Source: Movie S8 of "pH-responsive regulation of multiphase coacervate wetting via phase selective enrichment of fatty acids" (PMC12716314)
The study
The authors make cell-free synthetic droplets with an inner phase of PDDA/PAA and an outer phase of DEAE/PAA (charged polymers), add a fatty acid such as linolenic acid, and test how its concentration and the pH affect how the two phases wet each other.

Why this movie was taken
It tests chemical signalling to a droplet population. Four urease-containing alginate microgel beads (about 650 µm, about 3.1 mm apart) sit at the edges of the view; the large white discs there are probably these beads. Urease converts urea (4 mM) to ammonia, which raises the local pH. Droplets contain 2.5 mM linolenic acid and start at pH 8.3. The movie is MATLAB-processed fluorescence (Nile red for the outer phase, Pyranine for the inner), so colours are false. By the key of a companion movie, outer phase is white and inner droplets are coloured by percentage of their area overlapping the outer phase (red = 100%); the rest of the scale is not given here. The right half is black in the first and last frames. Playback is 710 times real time; no clock. The scale bar value is not legible.

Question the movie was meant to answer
Does the overlap between inner and outer phases change after urease beads are added and, if so, where and when?

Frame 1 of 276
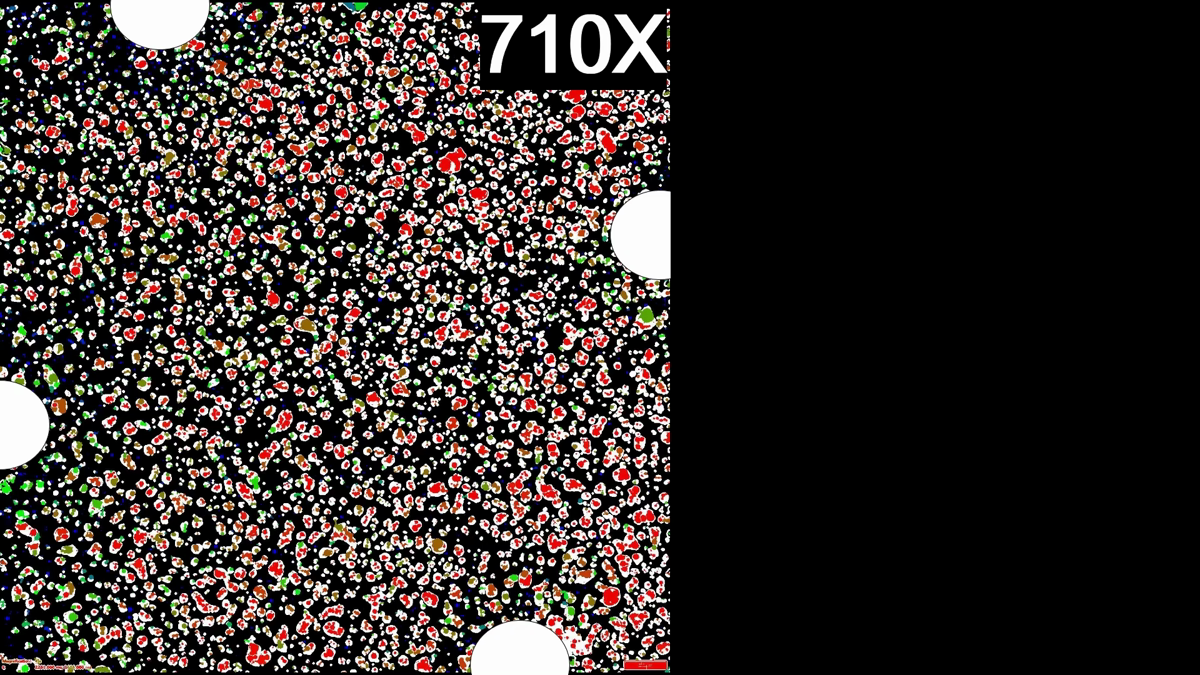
These are cell-free droplets, each held together by attraction between oppositely charged polymers. PDDA/PAA forms the inner phase and DEAE/PAA the outer, and how far one wraps the other depends on the tensions of their interfaces with each other and with the surrounding water. Linolenic acid probably tunes those tensions: as pH rises, more of it becomes a negatively charged soap that can bind polycations, while DEAE, unlike the quaternary amine PDDA, can lose charge. The four beads act as senders: their urease splits urea into ammonia, which should diffuse outward, raise the pH and ask the droplets to rewet. Over the millimetres between beads, small-molecule diffusion should take minutes to tens of minutes.

At this point engulfment dominates. Most larger droplets hold inner cores scored as fully overlapped and rimmed by outer phase, some with several cores that have not fused. Many small droplets show outer phase alone. A minority of cores score lower, and these look commoner beside several beads, especially the one at the left edge. An early ammonia response is likely, because the companion brightfield movie of this same field (S7) opens with droplets around every bead already filled with vacuoles; uneven starting material could add to it. Overlap is also measured in projection, so a core lying above or below outer phase could pass as engulfed.

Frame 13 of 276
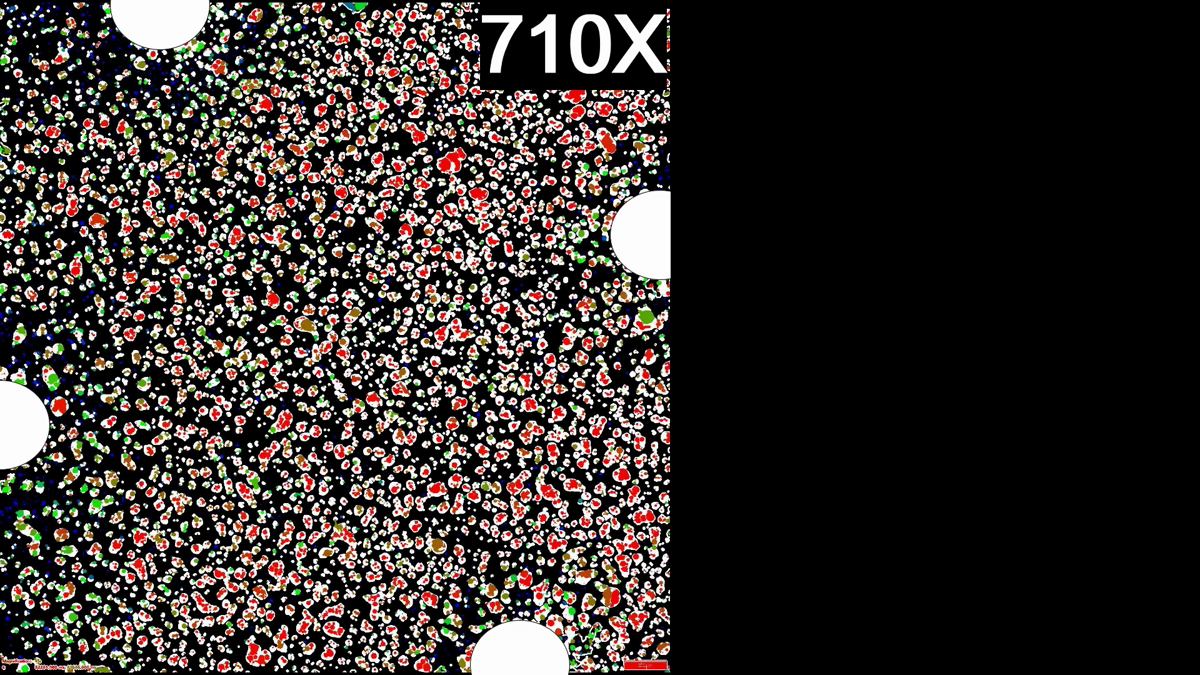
The droplets nearest the beads are losing engulfment, while those in the middle of the field keep their fully overlapped cores. A partly legible counter burned into the images puts this one roughly 80 s after the first; each image is held for about four playback frames, so the steps are sampling, not bursts of wetting. Overlap falls mainly within about 0.4 mm of the beads, most clearly beside the top and left ones, where low-scoring cores and small inner-phase spots with little outer phase appear. Farther out the scores do not change.

Onset near every sender, with distant droplets spared, fits ammonia raising pH locally, probably weakening the outer phase's hold as DEAE loses charge and linolenate binds polycation. The companion brightfield movie of this field shows vacuoles filling droplets over a similar distance from the beads at a similar time. The response is uneven: one large core touching the left bead moves to nearly full overlap instead. Brighter Pyranine is a weak alternative for the new spots, because its pKa near 7.4 (PMC9494743) leaves most of it already deprotonated at pH 8.3, though binding inside a droplet could shift that.

Beside the bottom disc a patch of outer phase seems to break up, but brightfield shows the real bead extending about 0.2 mm past that side of the disc, so the patch lies partly on the bead and is unreliable.

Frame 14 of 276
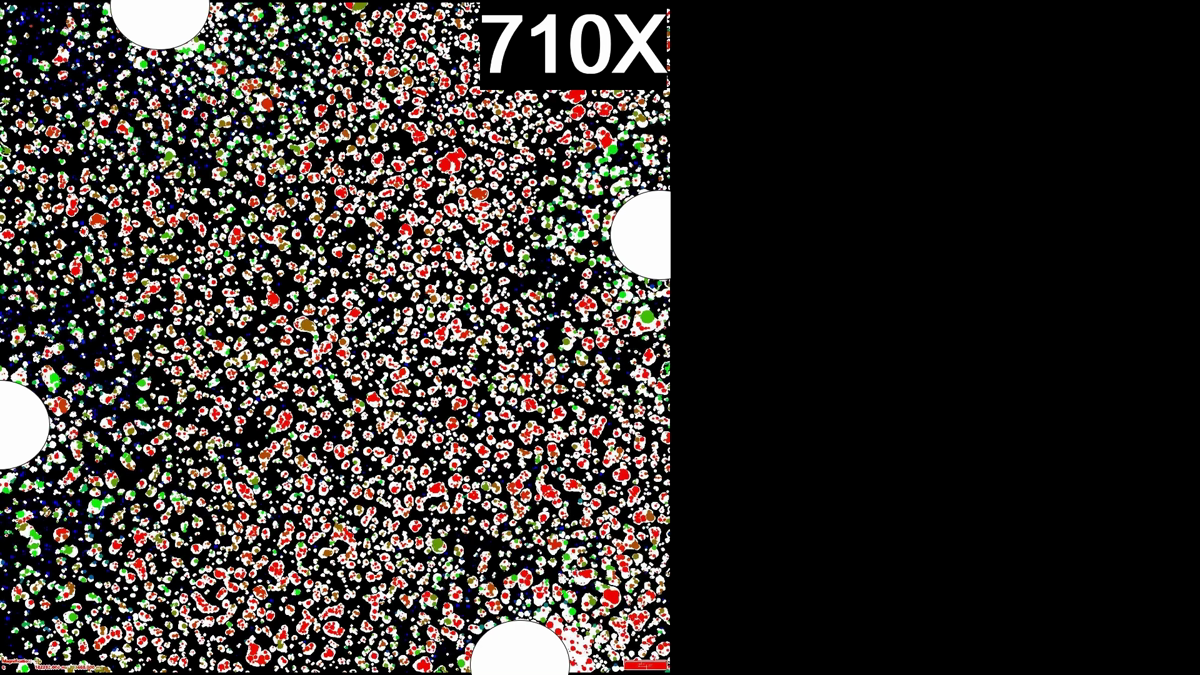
The droplets around the beads are being reorganised rather than simply losing engulfment, and the low-overlap zone is moving outward. About 100 s after the previous image, it reaches roughly 0.6 mm from the top and left beads, against 0.4 mm before. The right bead, which lagged earlier, now has a dense halo of low-scoring cores and small outer-phase droplets. The middle of the field stays mostly engulfed, as expected if ammonia spreads from each sender.

Close to the left bead, outer phase now covers more of many droplets, and several tiny, fully overlapped cores appear beside larger, partly exposed ones. The large core touching this bead breaks up inside its droplet into several pieces. In the companion brightfield movie of this field, a front of vacuolisation has reached about the same distance by this time. So rising pH is probably making the outer phase take up water and demix from within, breaking up the inner phase or opening small pockets between its pieces before they can fuse.

Beside the bottom disc the broken-up patch now reads as outer phase studded with overlapped cores, but it lies partly on the bead's own flank and cannot be trusted either way.

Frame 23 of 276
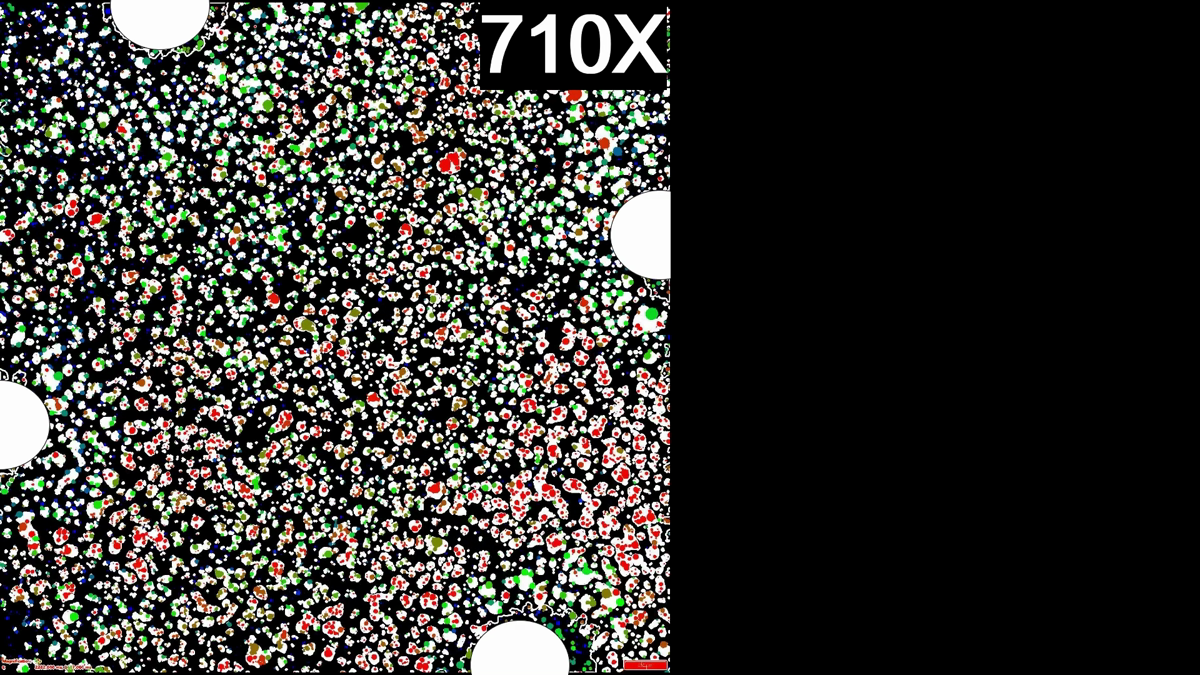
The loss of engulfment has spread from halos around single beads to much of the population. In the first image of the interval the low-overlap halo creeps out to about 0.75 mm. The next one opens a new recording: the burned-in counter restarts near zero, so the large jump at frame 23 spans an unrecorded gap. The companion brightfield movie, which matches these early halos in time, runs to about 8 minutes, so the gap is probably at least a few minutes. Partly exposed cores now dominate around the top and right beads and between them, and overlap has also dropped somewhat in the middle of the field, as expected if ammonia from neighbouring senders overlaps. The response is uneven: one large core midway between the top and right beads stays engulfed, while a smaller one on the right bead's side of it loses overlap.

Between the right and bottom beads, droplets remain engulfing but now hold several small cores in broader outer phase, and across the field outer phase covers more area. Vacuolated droplets would look like this, and closer to the bottom bead cores are already exposed, so swelling and subdivision may precede expulsion as pH rises.

Beside the bottom disc the patch now reads as scattered low-overlap cores inside an empty outline. Similar jagged outlines surround every bead, so this is probably a segmentation failure at the bead edge rather than loss of outer phase.

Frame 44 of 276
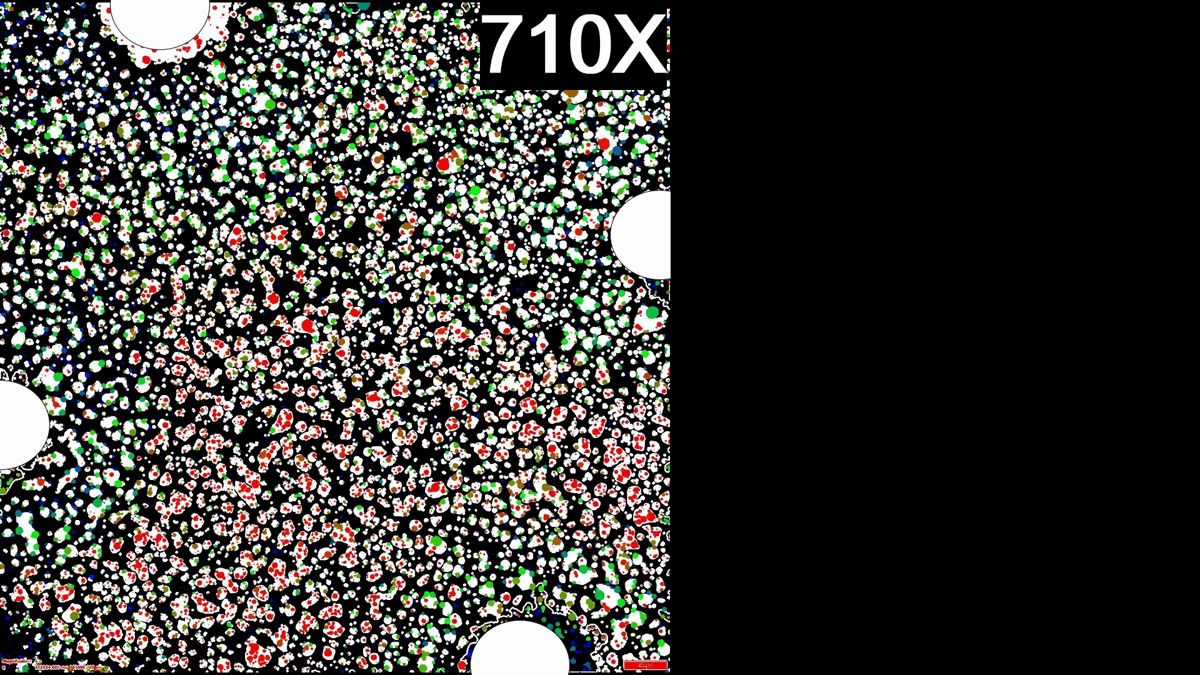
The droplets seem to be passing through two states in sequence, each moving outward from the beads. In the middle of the field and between the left and bottom beads, outer phase has broadened around many droplets, which now hold several small, fully overlapped cores. Outer phase now covers about 31% of the field, against 23% at the start, and overlap in the interior rises slightly. One large central core goes from partly exposed to engulfed, so the exposure there was partly reversible. Swelling of the outer phase by vacuoles, as the companion brightfield movie of this field shows at its front, would explain both the extra area and the wrapping, though a brighter Nile red signal could also enlarge the outline.

Nearer the beads, the next state follows: the multi-core cluster between the right and bottom beads, largely intact until about frame 37, now has partly exposed cores, as do droplets just below the right bead. This supports swelling and subdivision preceding exposure. Rising pH probably shifts the interfacial balance non-monotonically, as linolenate ionises and DEAE loses charge, first favouring wrapping and then partial wetting. This sequence takes about 6 minutes of recording.

The shell of apparent outer phase around the top bead fills in abruptly after frame 41, probably because segmentation filled a closed outline. The empty outline beside the bottom bead is probably the same artefact unfilled: in a companion movie of wetted droplets (S4), large cores inside unfilled outlines also score lowest.

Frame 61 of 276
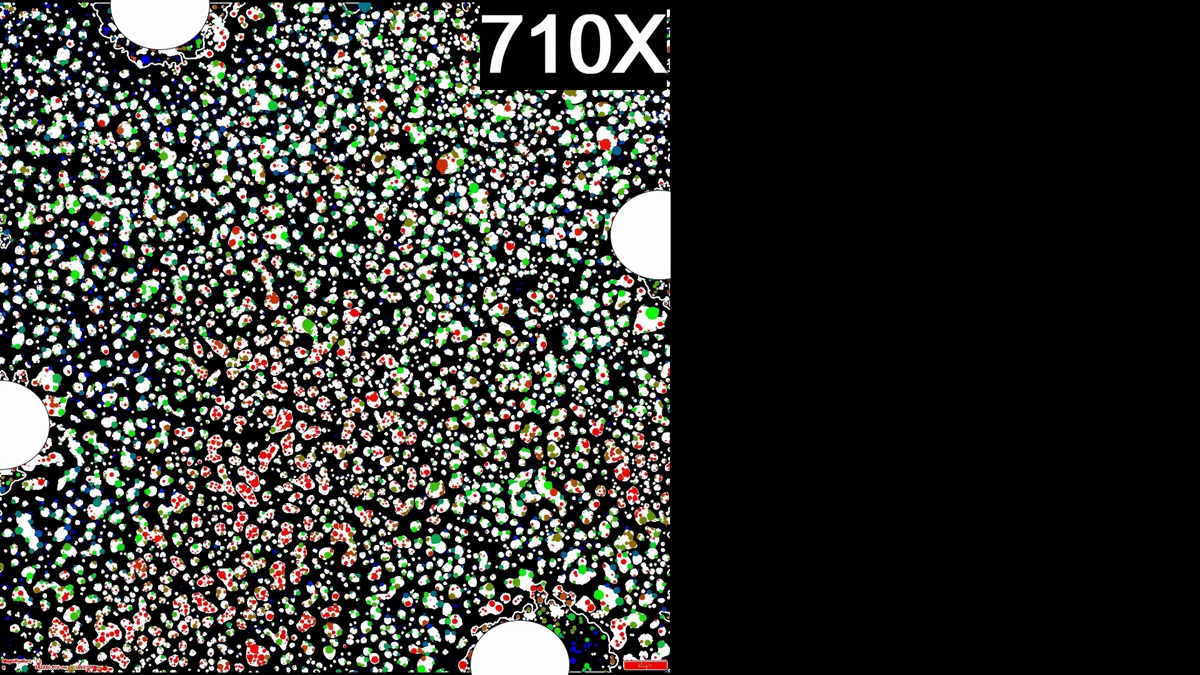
The second transition, from wrapped multi-core droplets to partial wetting, is now reaching the far interior. The main change comes between frames 50 and 53, with further steps up to frame 61, and the swollen outer phase starts to shrink. Around the middle and between the right and bottom beads, cores that were fully overlapped sit partly exposed at droplet edges, and the large central core, engulfed again at frame 44, is exposed once more. Fully wrapped droplets persist mainly in a zone running from the lower middle toward the gap between the left and bottom beads. That gap is the widest between neighbouring beads, about 3.6 mm against 2.7 to 2.8 mm for the closest pairs, so distance alone may delay the droplets there. The gap between the top and right beads is almost as wide and has already converted, so unequal ammonia output or timing may add to it.

Right beside the bottom bead, and less so the left, several droplets again hold fully overlapped cores while their outward neighbours stay exposed. This may be a third, re-entrant wrapping state at the highest pH, though segmentation is least reliable there. The top bead's shell fills and empties repeatedly, supporting my view that it is an outline-filling artefact.

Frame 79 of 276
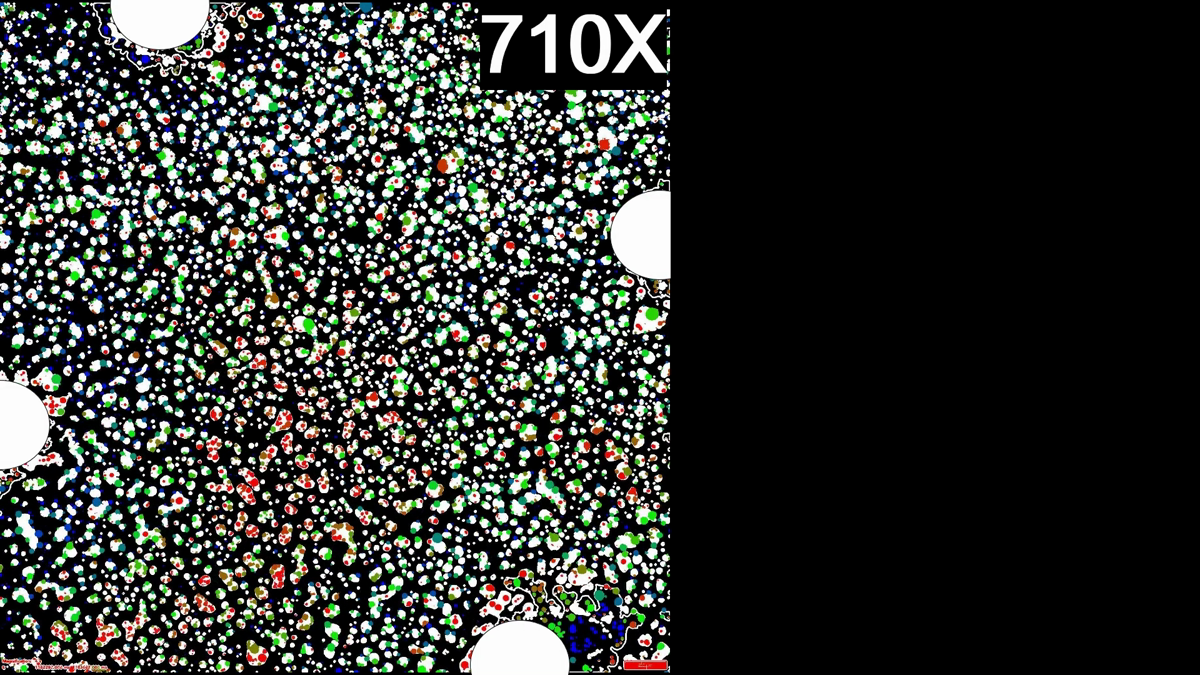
The partial-wetting transition is now consuming the last wrapped refuge. Over about 7 minutes the wrapped zone shrinks gradually from its edges, without the earlier jumps. Many multi-core droplets in the lower middle, and between the right and bottom beads, shift from fully overlapped cores to partly exposed ones at their rims. The outer phase around them contracts at the same time, its area in the refuge falling by about a sixth, so droplets seem to be losing the swelling that had wrapped their cores. The number of separate cores there hardly changes, so cores are mostly reaching the surface before they fuse. The large central core loses a little more overlap. This slow inward retreat fits ammonia from all the senders filling the remaining low-pH pocket and flattening the gradient. Large cores, such as the one midway between the top and right beads, barely respond, perhaps because bigger cores rearrange slowly.

On one side of the bottom bead, cores score the lowest overlap, but they sit within an unfilled outline and partly over the bead's own flank, so this is not evidence that they separate from outer phase. On its other side, full overlap comes and goes as the surrounding outline fills and empties, so my suggested third, re-entrant wrapping state there is doubtful.

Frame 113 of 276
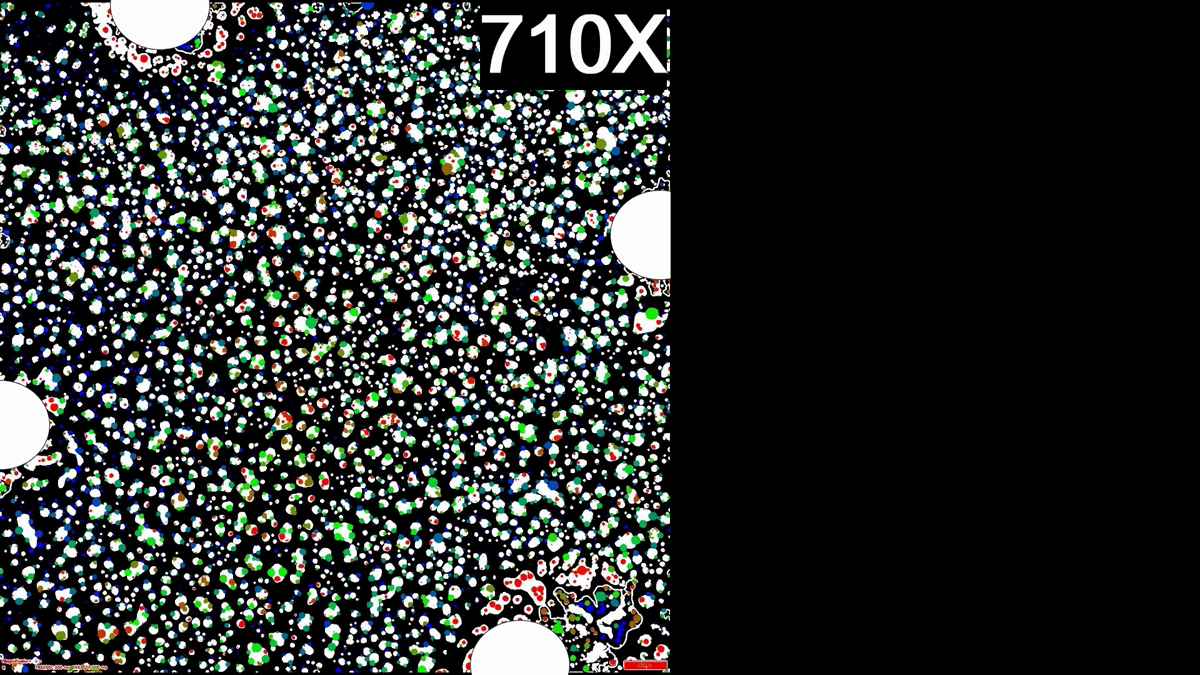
Partial wetting has now taken over nearly the whole field, and the last wrapped refuge in the lower middle is almost gone. Its multi-core droplets convert gradually over about 13 minutes, and by frame 113 most carry fewer, larger cores partly exposed at the rim. In an arched droplet there, a row of small cores along the inner side fuses into one round core by about frame 100, while the neck below thins; by frame 113 the neck has pinched through and the lower limb is separate. Both phases are therefore still fluid enough for surface tension to fuse cores and to divide a droplet.

Already exposed cores slide lower: the large central core and one between the right and bottom beads both lose more overlap. Contact between phases thus keeps weakening as pH presumably rises. Two large cores between the top and right beads also lose overlap, so my remark that large cores barely respond described a delay.

Beside the top bead, a ring of droplets with fully overlapped cores appears within two images, by about frame 91, and persists; a similar group grows beside the bottom bead. That persistence revives the re-entrant wrapping idea, though the ring replaces an unfilled outline, so outline filling could explain it.

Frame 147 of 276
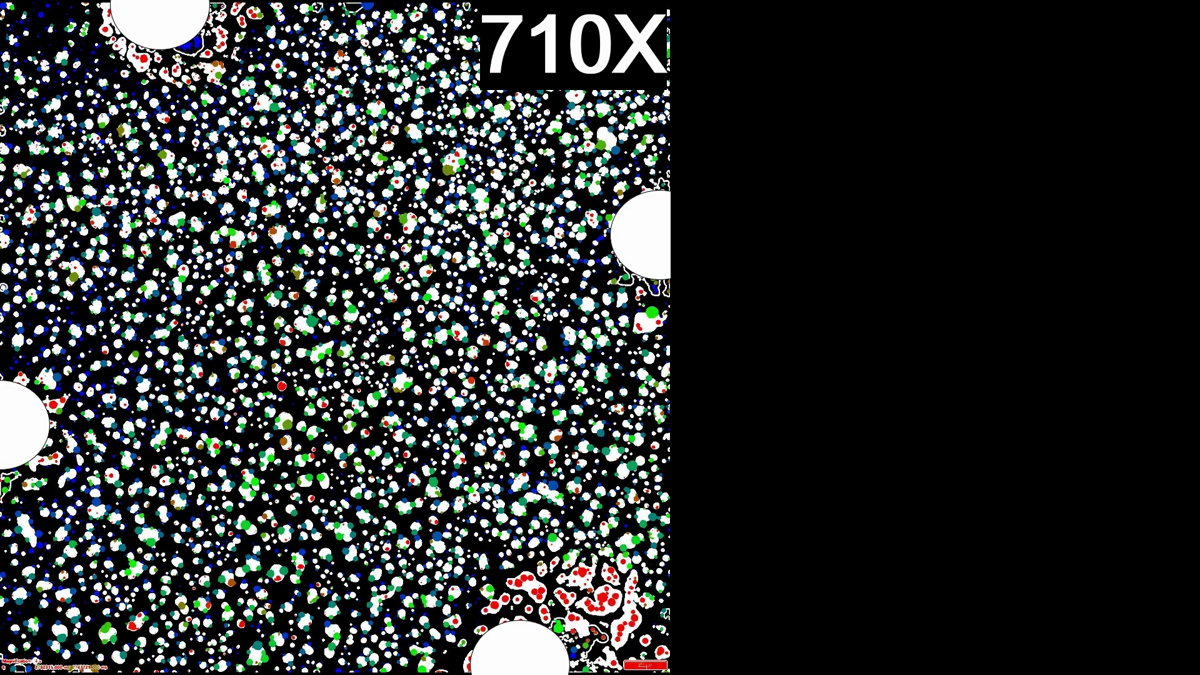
The last engulfing droplets of the lower middle are completing the move to partial wetting, so most of the population now shares one state. One multi-core droplet there still holds fully overlapped cores at about frame 124. By frame 130 these read as a single, partly exposed core, probably because they fused on reaching the surface. Its neighbours follow more slowly, and two large cores between the top and right beads lose a little more overlap. The slide in overlap continues elsewhere too: on an even scale, average overlap in the interior falls from about 51% to 42% over 13 minutes, and lowest-overlap cores rise from about a fifth to a quarter of the inner phase. That fits pH still rising while the gradient flattens, although a few cores, including one near the centre, stay engulfed.

Beside the bottom bead, a whole patch of low-overlap cores jumps to full overlap at about frame 121 and stays there. The enclosing outline fills as outer phase at the same moment, too collectively for independent rewetting. This is a segmentation switch, so persistence alone cannot support re-entrant wrapping; equally, the low scores before the switch may have been the error, and the cores may have been inside outer phase all along.

